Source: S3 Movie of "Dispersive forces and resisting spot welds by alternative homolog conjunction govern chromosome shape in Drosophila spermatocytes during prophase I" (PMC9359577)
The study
The authors film living Drosophila melanogaster spermatocytes with altered chromosomes to learn what governs chromosome territories, the separate regions occupied by chromosomes in the nucleus before meiosis I, and how homologous chromosomes stay linked.

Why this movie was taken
To follow one spermatocyte through meiosis I after Cas9 and a guide RNA (bam-GAL4-VP16 driven) were expressed to cut the dodeca satellite, a repeat next to the centromere of chromosome 3. Green is Cenp-A/Cid-EGFP (centromeres); magenta is His2Av-mRFP (chromatin). Single panel, spinning disc confocal, cells released from testes. The first time point, 7:30 min before onset of nuclear envelope breakdown, is rotated in 3D, first plain, then with coloured surfaces around territories (chromosomes X, Y and 4 red; 2 yellow; 3 blue). These rotations are changes of view, not cell movement. Maximum intensity projections over time follow; drawn tracks mark chromosome 3 centromeres. The printed clock runs 0:00:00 to 0:51:45 (h:min:sec); stacks are probably 45 s apart. Scale bar 3 µm. Chromatin display was adjusted over time.

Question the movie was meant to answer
How are chromosome territories arranged after dodeca satellite targeting, and how do chromatin and the chromosome 3 centromeres behave during meiosis I?

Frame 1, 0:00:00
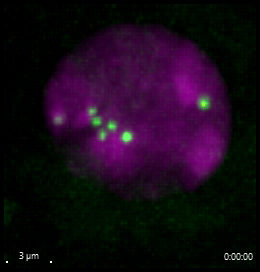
This is a Drosophila primary spermatocyte nucleus late in prophase I, 7.5 minutes before nuclear envelope breakdown begins. Four chromosome pairs normally occupy three main territories near the envelope: one for chromosome 2, one for chromosome 3, and one for X and Y, with the small fourth chromosomes often nearby. Fly males make no crossovers or synaptonemal complex; from other work, conjunction proteins such as SNM, MNM, UNO and, for autosomes, TEF hold homologs together until anaphase I. Each bivalent must then attach its two homologous centromeres to opposite spindle poles.

Here Cas9 was directed to the dodeca satellite beside the chromosome 3 centromere. Cutting there could separate centromeres from arms, or misrejoin the ends, and so test what keeps a chromosome in one territory and linked to its homolog.

The nucleus is still intact and uncondensed: His2Av fills a rounded volume about 12 µm across, with diffuse denser patches mostly toward the periphery. Cenp-A marks about seven foci, near the eight expected if homologous centromeres are apart and sister centromeres together; brighter foci may hold more than one centromere. Five foci cluster near one chromatin mass, while two lie apart at opposite sides. This projection alone cannot assign patches or foci to chromosomes, or show whether the cuts have altered the territories.

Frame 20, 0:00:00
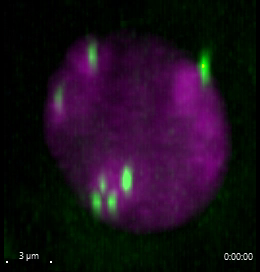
No time passes here: the same nucleus is being turned, and this depth view corrects the earlier five-focus cluster. One of those centromeres belongs on a different side of the nucleus and overlapped the group only in projection. Four Cenp-A foci remain grouped at one peripheral chromatin mass, two lie apart near another edge, each beside a small, weak His2Av patch, and one sits at the nuclear surface beside a larger mass. The foci's elongation is poor axial resolution, not stretched centromeres.

Four clustered foci would fit X, Y and the two fourth chromosomes, though this is a guess. The lone focus carries the authors' track mark for chromosome 3, so the separated pair is probably chromosome 2, with one focus per homolog. Other work finds two Cenp-A dots in almost every large autosome territory (PMC8559962), so the lone focus probably holds both chromosome 3 centromeres, unresolved, which would make eight in all. How much of the broad chromatin beside it is chromosome 3 cannot be told from His2Av alone.

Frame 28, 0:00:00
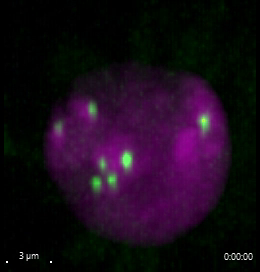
The nucleus is still at the same instant, so nothing in the cell has moved. The new viewing angle instead tests which centromeres really sit with which chromatin. Seven Cenp-A foci persist. The isolated pair, probably chromosome 2's, remain nearly 4 µm apart, and each keeps its own small His2Av patch as the view turns, so those associations are probably real rather than chance overlap.

On the opposite side, the lone centromere marked as chromosome 3 now projects inside the nuclear outline, between a compact dense chromatin mass and a fainter peripheral one. The broad chromatin on that side may therefore be two parts, still with only one resolved Cenp-A focus between them. They could be two lobes of one chromosome 3 territory, or two separate territories. The second possibility would fit dodeca cutting that has let the chromosome's parts move apart, but it remains a guess from unmarked chromatin.

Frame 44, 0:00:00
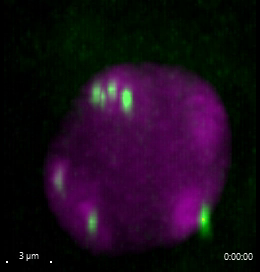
The chromosomes have not moved, since this is still the same instant seen from another side, but the view shows more clearly which chromatin has a centromere. The Cenp-A focus marked as chromosome 3 stays against the outer edge of the compact His2Av mass, at the nuclear surface. The fainter peripheral mass now separates from it by several micrometres and has no focus of its own. My earlier placement of this centromere between the two masses was therefore partly an overlap in projection, and two lobes of one territory now looks less likely.

A chromatin territory without a centromere is what dodeca cutting could produce if it severed an arm of chromosome 3 from its centromere. The compact mass, with the marked focus, would then be one part of chromosome 3 and the fainter mass another. The isolated pair, each with a small chromatin patch, is more likely chromosome 2, and the four grouped foci remain with their own peripheral chromatin, consistent with X, Y and 4. The chromatin identities are still inferred.

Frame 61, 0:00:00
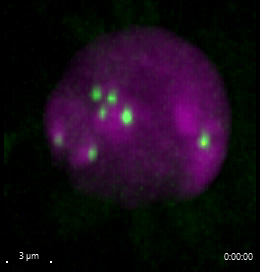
The nucleus is still at the same instant, and turning it gives further evidence on which centromere belongs to which chromatin. The four grouped centromeres are now clearly separate, spread over about 2-3 µm on one side of a moderately dense His2Av mass, with the brightest focus at its edge. That fits a shared X, Y and 4 territory.

The chromosome 3 focus again lies between the compact mass and the fainter peripheral chromatin in projection. Because the previous view put the fainter mass several micrometres away and the compact one close by, the compact mass remains the better partner, although the centromere is at its margin. This focus is brighter than either member of the isolated pair, as expected if it holds two unresolved chromosome 3 centromeres, making eight in all. Brightness alone cannot prove that.

The isolated pair, probably chromosome 2's, still carry only weak chromatin patches, across the nucleus from the fainter mass. That mass therefore still has no visible centromere, which keeps a severed chromosome 3 arm likely but unproven.

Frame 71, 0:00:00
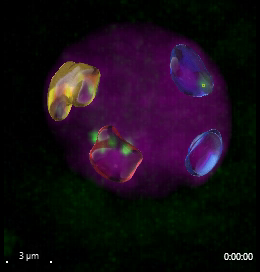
Chromosome 3 occupies two separate territories in this still-intact nucleus, where one would be expected; a control spermatocyte from the same study has a single chromosome 3 territory with two centromeres inside it, and another dodeca-targeted cell also has two territories. The authors' surfaces, added at the same instant, show that only one of the two here has a centromere: the tracked Cenp-A focus sits at its edge, while the other, its centre about 6 µm away, has no visible focus. The isolated pair belongs to chromosome 2, whose territory is bilobed, and the four grouped foci to X, Y and 4.

Dodeca cutting therefore probably severed one chromosome 3 arm from the centromere, though a centromere freed from both arms and merely lying beside one is not excluded. If the two homologs had simply separated, each territory should have a centromere. Instead, each territory probably holds a pair of homologous arms, and the bright lone focus both chromosome 3 centromeres, unresolved. That would mean arms can form a territory without a centromere, though homolog pairing is not resolved here.

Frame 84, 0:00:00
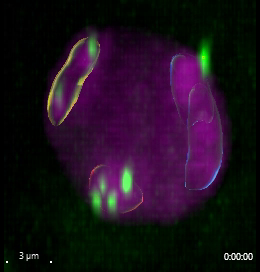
The nucleus is still at the same instant, and this more side-on view supports a chromosome 3 territory that lacks a centromere. No Cenp-A focus comes into view on that territory, while the tracked focus stays at the outer edge of the other, against the nuclear surface. The two chromosome 3 territories now overlap only along the line of sight; the previous view showed a gap of about 2 µm, although a chromatin thread too thin for His2Av to reveal could still join them.

Chromosome 2 gives an internal comparison: its territory is one elongated body along the nuclear periphery, with two centromeres about 4 µm apart inside it. Homologs can therefore share a territory while their centromeres are separated. Its territory also lies several micrometres from that of X, Y and 4.

One X, Y and 4 focus is as bright as the chromosome 3 focus, so brightness is weak evidence that the latter holds both centromeres; the count of eight is a better argument.

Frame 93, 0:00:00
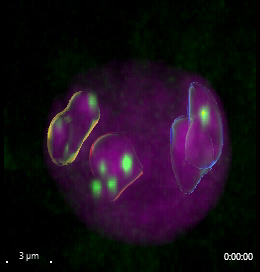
The chromosomes have not moved, as this is still the same instant, but the turn checks which chromosome 3 territory owns the centromere. The tracked Cenp-A focus now projects over the territory I called centromere-free. As the view tilts, however, the focus sweeps along with the other territory and in the opposite direction to this one, so they lie at different depths and the overlap is only in projection. One chromosome 3 territory therefore still has no visible centromere, which continues to favour arms severed by dodeca cutting.

Chromosome 2's territory shows a waist, with one centromere near the outer side of each lobe. The lobes could be partly separated homologs or different arms, which His2Av cannot distinguish. At least one of the four X, Y and 4 centromeres projects just outside its surface, so a centromere at a territory's margin is not peculiar to cut chromosome 3; the drawn surfaces may also miss weakly labelled chromatin.

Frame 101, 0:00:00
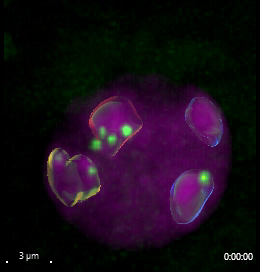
The nucleus is still at the same instant, but this view gives the clearest evidence that chromosome 3 forms two separate territories, making four territories where three would be expected. They overlapped in projection before; now a gap of about 1.5 µm opens between their surfaces. The tracked Cenp-A focus stays with one territory and projects onto its end nearer the other, roughly 2 µm from it. That closeness comes from the viewing angle: judged from its sweep through the turn, the centromere lies on the outer side of its own territory in depth and about 6 µm from the centre of the other, so its position does not point to where an arm was lost.

The two territories look similar in size. Similar sizes would fit paired left arms in one and paired right arms in the other, but also one homolog each; the missing centromere favours separated arms. Chromosome 2 shows a deep cleft with a centromere in each lobe, yet remains joined as one territory.

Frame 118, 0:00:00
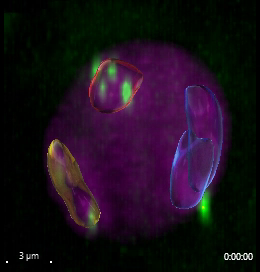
The nucleus is still at the same instant, and the new angle shows that the chromosome 3 centromere is at the nuclear periphery, not in the interior between the two chromosome 3 territories. As the view tilts, the tracked Cenp-A focus emerges on the outer side of its territory, about 0.5 µm beyond the drawn surface, near the edge of the diffuse His2Av. This confirms that the centromere's approach toward the other territory in the last view was projection. It also leaves open whether the centromere is still embedded in its territory or only lies against it.

The centromere-free territory also lies along the periphery, so a chromosome 3 portion apparently needs no centromere of its own to occupy a peripheral territory. The overlap now seen between the two is again along the line of sight. Chromosome 2 appears edge-on as a thin body hugging the nuclear margin, supporting one continuous, flattened territory despite its cleft.

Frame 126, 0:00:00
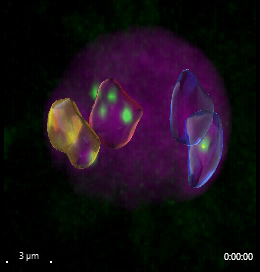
The nucleus is still at the same instant, and this turn again tests which chromosome 3 territory owns the centromere. The tracked Cenp-A focus now projects inside one chromosome 3 surface, but during the tilt it sweeps together with the other, staying within about 1 µm of that territory's end, while the surface it overlaps shifts slightly the opposite way. The overlap is therefore along the line of sight, and one chromosome 3 territory still has no visible centromere, as expected if dodeca cutting severed arms. Its projection well inside the nuclear outline does not contradict a peripheral centromere, because the envelope also curves over the top and bottom of the nucleus.

Chromosome 2 and the X, Y and 4 territory now seem to touch, yet the previous view showed about 3 µm between them, so they are separate. Chromosome 2 is broad and waisted face-on, supporting a single flattened territory.

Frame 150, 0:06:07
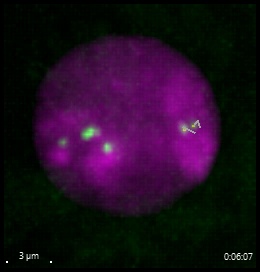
The spermatocyte is nearing nuclear envelope breakdown, with the envelope probably still intact, since His2Av still fills a sharply bounded nucleus. Real time is now running, and the territories look denser, consistent with chromatin condensing, although the display was adjusted.

The lone chromosome 3 focus stays single to 4:02, then resolves into two tracked foci by 4:44. They lie about 0.4 µm apart at first, 1.0 µm at 5:25 and 0.6-0.7 µm at 6:07. With six foci on the chromosome 2 and X, Y and 4 side at 4:44, that makes the expected eight and supports my reading that it held both homologous centromeres.

Between these two consecutive stacks, about 45 s apart, the pair also moved about 2 µm from beside one chromosome 3 territory toward the other, and now lies between them. The other foci shifted much less, so in-plane nuclear turning alone does not explain it. Envelope-linked microtubule forces are a possible cause, but depth changes are hidden. The two territories also appear closer, so which one owns the centromeres, and whether the arm is fully severed, is less certain.

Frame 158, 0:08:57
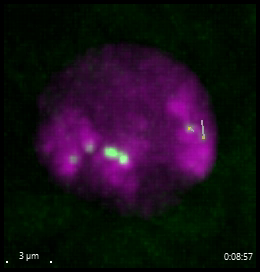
The spermatocyte enters nuclear envelope breakdown. His2Av fills a smooth sphere until 8:14; by 8:36 the margin is ragged, the diffuse signal between chromosomes has begun to fade, by only about an eighth, and the chromosome masses are denser. Unbound His2Av is probably starting to leak into the cytoplasm while chromatin condenses. In fly spermatocytes, breakdown is incomplete, with membranes persisting around the spindle.

The two chromosome 3 centromeres shift back and forth by up to about 1.3 µm between stacks and separate from 0.6 to about 1.1 µm, one now beside each chromosome 3 mass. The movements begin before the boundary breaks, so forces transmitted through the envelope are plausible; kinetochore attachment is not shown. Both masses remain on the same side, so the centromeres' ownership and any break between arms stay unresolved.

Elsewhere, the bright, probably X, Y and 4 centromeres move about 2 µm inward and gather closely, and a dim focus, probably chromosome 2's, emerges from overlap with them.

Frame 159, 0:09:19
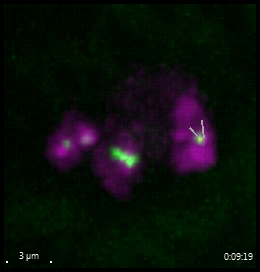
The nucleus loses most of its unbound His2Av within one 45-second interval between stacks, so the envelope is now open to large molecules. The rounded diffuse volume still present at 8:57 has become a faint residue on one side, with about a quarter of its former signal, while the chromosome masses stay bright, so display adjustment alone is unlikely to explain it.

Three separate chromatin groups remain, more compact and clearly delimited. The two chromosome 3 masses now look almost continuous in projection, so the separation of their territories does not yet show that they are unlinked.

The chromosome 3 centromeres go from about 1.1 µm apart to one unresolved focus beside the lower mass. One moves roughly 1 µm and the other little, so their earlier separation was not stable bipolar attachment. Early, unstable microtubule contacts probably move them, though overlap in depth is possible. Chromosome 2's centromeres shift about 0.5-1 µm and remain apart.

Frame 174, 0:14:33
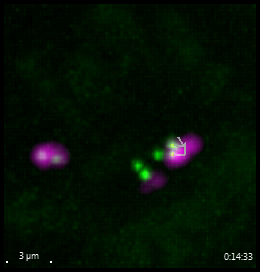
The spermatocyte is now in prometaphase I, and chromosome 3's two territories behave as one connected body. The last diffuse His2Av has gone by 10:01, when two lobes meet at a bend with the centromeres at the junction, and by 12:06 they have condensed into a single oval that moves about 2 µm inward with both centromeres. I therefore leaned too far toward fully severed arms: separate territories can still be linked, probably through chromatin near the centromere. Whether the lobes are arms or homologs, and whether cut ends remain, is unresolved, and separate bodies lying together are not excluded.

Chromosome 3's centromeres stay only about 0.6-0.8 µm apart and their axis keeps changing, so they show no steady pull toward opposite poles. Chromosome 2 also compacts, to about 2.6 µm, its centromeres shifting repeatedly. The X, Y and 4 group opens into four foci by 12:06 and approaches chromosome 3; foci beyond the visible chromatin are probably the small fourth chromosomes, which in control cells carry too little His2Av to show (PMC7529252). Microtubules probably drive this search for attachment.

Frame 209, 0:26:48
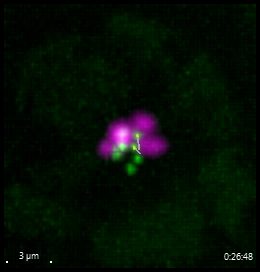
The spermatocyte gathers its bivalents during prometaphase I. Chromosomes 2 and 3 begin about 9 µm apart; X and Y join chromosome 2 by 20:29. Chromosome 2 then does most of the travelling: with X and Y it crosses about 5 µm, more than 2 µm of it between two consecutive stacks near 21:00, and reaches the nearly stationary chromosome 3 by 24:20, probably moved by spindle microtubules. Such jumps are normal in fly prometaphase I (PMC7529252).

Chromosome 3's condensed oval opens into a V of two His2Av lobes from about 17:21 to 18:44, closes, then opens again from 21:53 until now. The lobes travel together, with both centromeres at or just beyond the vertex. This strengthens the case for a link near the centromere and favours paired left and right arms as lobes over separated homologs, although the link itself is not visible. My "single oval" was therefore only a compact phase or view.

These centromeres mostly stay close together on one side, parting to about 0.9 µm only briefly at 19:05 and to 0.8-0.9 µm now, too fleetingly to show bipolar tension. Chromosome 2's lie on opposite sides at 22:35, about 1.7 µm apart, but do not visibly hold that arrangement. Two dim foci leave the X-Y chromatin as a close pair without visible His2Av, supporting their identity as fourth chromosomes.

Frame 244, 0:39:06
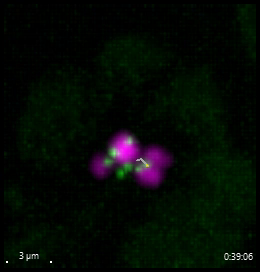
The spermatocyte is still in prometaphase or metaphase I: no homologs part over these 12 minutes, so the conjunction evidently still holds. The bivalents stay gathered as a compact group, with most centromeres facing inward and chromatin outward.

Chromosome 3's two lobes hinge repeatedly. They splay until a cleft shows at 33:07, with lobe centres almost 2 µm apart and one lobe against chromosome 2, close by 34:53, and form a V again now. They never drift apart, and the centromeres stay at or near the inner side of the V, strengthening the case for a flexible link near the centromere. The centromeres collapse to one focus at 28:54 and are at most about 0.6 µm apart now, so their wider separation at the start of this interval was transient.

Chromosome 2's probable centromeres lie on opposite sides of its mass, about 1.4 µm apart, possibly bi-oriented. A spindle axis tilted toward the viewer could hide chromosome 3's stretch. The probable fourth-chromosome pair rejoins the group by 31:01.

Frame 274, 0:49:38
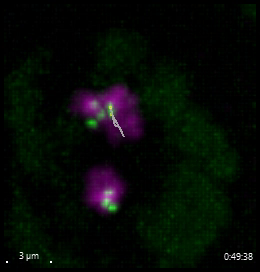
The spermatocyte enters anaphase I between 46:08 and 46:50, but chromosome 3 fails to disjoin. Beforehand, from 39:48 to about 43:00, a narrow His2Av-free gap of about 0.5 µm opens between chromosome 3 and the other bivalents; its lobes merge into one round mass with both centromeres, barely resolved, on the side facing chromosome 2. Chromosome 2's centromeres hold about 1.4-1.7 µm apart on opposite sides of its mass until 46:08, as expected for bi-orientation. Its chromatin has divided by 46:50, its centromeres are 3 µm apart by 47:32, and by 49:38 two chromatin groups lie about 6 µm apart. From other work, separase cleaves UNO to release homolog conjunction (PMC7529252).

Both chromosome 3 centromeres go to the same pole, moving almost 4 µm from 46:08 while staying roughly 0.5 µm apart, so the Cenp-A foci divide 5:3 instead of 4:4. The three at the other pole are probably one each from chromosome 2, X or Y, and chromosome 4. A tilted spindle hiding chromosome 3's stretch now looks unlikely, since both centromeres were probably attached to one pole.

Both His2Av lobes go with their centromeres, one lagging; no acentric mass is left behind, so a physical link is likely. Anaphase comes about 39 minutes after envelope breakdown began, against about 26 in published controls (PMC4847790), so faulty attachment may have delayed it. Dodeca damage probably disturbed bi-orientation, but chance misorientation or misjoined ends remain possible.

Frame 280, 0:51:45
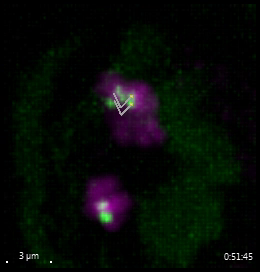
Anaphase I continues, and chromosome 3's non-disjunction persists to the end of the movie. The two centromere groups separate from about 6 to nearly 8 µm, with a brief partial reversal near 51:03, probably from spindle movement or tilt. Both chromosome 3 centromeres stay about 0.5 µm apart and move with the same group. Five foci remain at that pole; at the other, the earlier three now overlap as two. If division completes this way, one daughter would get both chromosome 3 homologs and the other none.

Centromeres lead, and chromatin drags behind. The chromosome 3 group lengthens to about 5 µm, with dim, lobed His2Av lagging toward the spindle middle. It remains continuous with the centromeric chromatin, which favours a stretchable link that survives dodeca targeting, though a thin break or an acentric piece lying alongside is not excluded. The frayed lobes may be arms or chromatids separating after cohesion loss. The other group's chromatin also spreads into lobes behind its centromeres.

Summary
This primary spermatocyte enters meiosis I with chromosome 3 split between two territories. The only resolved chromosome 3 centromere focus lies at the outer margin of one. Homologs stay linked without crossovers, by conjunction proteins known from other work, until anaphase I. The focus resolves into two centromeres between 4:02 and 4:44. The nuclear outline breaks up between 8:14 and 8:36, and most soluble His2Av disperses by 9:19.

As chromatin condenses, the two chromosome 3 masses meet (10:01) and look like one oval by 12:06. During prometaphase, probably moved by spindle microtubules, chromosome 2 with X and Y travels to chromosome 3, and the bivalents are gathered by 24:20. Chromosome 3 repeatedly opens into a V with its centromeres near the vertex, so a link between the lobes is likely but unseen. Chromosome 2's probable centromeres settle on opposite sides of its mass, whereas chromosome 3's show no sustained stretch.

Homologs separate from 46:50, about 39 minutes after breakdown began, later than the roughly 26 minutes of published controls (PMC4847790). Both chromosome 3 centromeres go to one pole, giving five foci against three. By 51:45 the groups are nearly 8 µm apart, with chromosome 3 chromatin lagging.

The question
The movie answers partly. The surface views at 0:00:00 clearly show four territories, two of them chromosome 3, and only one with an associated centromere; these identities rely on the authors' surfaces and track marks. In the same study, a control cell has one chromosome 3 territory with two centromeres, and a second targeted cell has two territories with no focus inside either, which supports cutting as the cause of the split. Separated left and right arm pairs fit best, but nothing labels arms or cut ends. Frames from 10:01 to 39:06 show both masses condensing and travelling together, which argues against free, acentric arms but does not show the link. Frames from 46:50 to 51:45 clearly show chromosome 3 non-disjunction. One cell cannot show that dodeca targeting caused it.

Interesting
1. Before visible envelope breakdown, the chromosome 3 centromeres resolve into two and move about 2 µm within one 45-second step (4:02-4:44), unlike the other foci. Cytoplasmic microtubules may pull centromeres through the envelope, although microtubule inhibitors do not block the forces of earlier territory formation (PMC8559962). Confidence is low to moderate, because depth is hidden; track in 3D with tubulin and envelope markers, with and without colcemid.

2. Chromosome 3's lobes hinge but never drift apart, and lagging chromatin stays continuous in anaphase. Damaged pericentromeric chromatin may be stretchable, allowing arms to occupy separate territories yet stay linked. I am fairly confident of the joint movement, less of the link; label dodeca and each arm, and sever the vertex by laser.

3. Chromosome 3's centromeres stay close and co-segregate, while chromosome 2's lie about 4 µm apart within one territory in prophase and later disjoin. Control large autosome territories almost always show two Cenp-A dots (PMC8559962), so chromosome 3's single focus is unusual. Cutting may fuse homologous centromere regions or impair bi-orientation. The non-disjunction is clear, but its cause is not; compare frequencies with uncut controls, and image kinetochores, microtubules and dodeca.

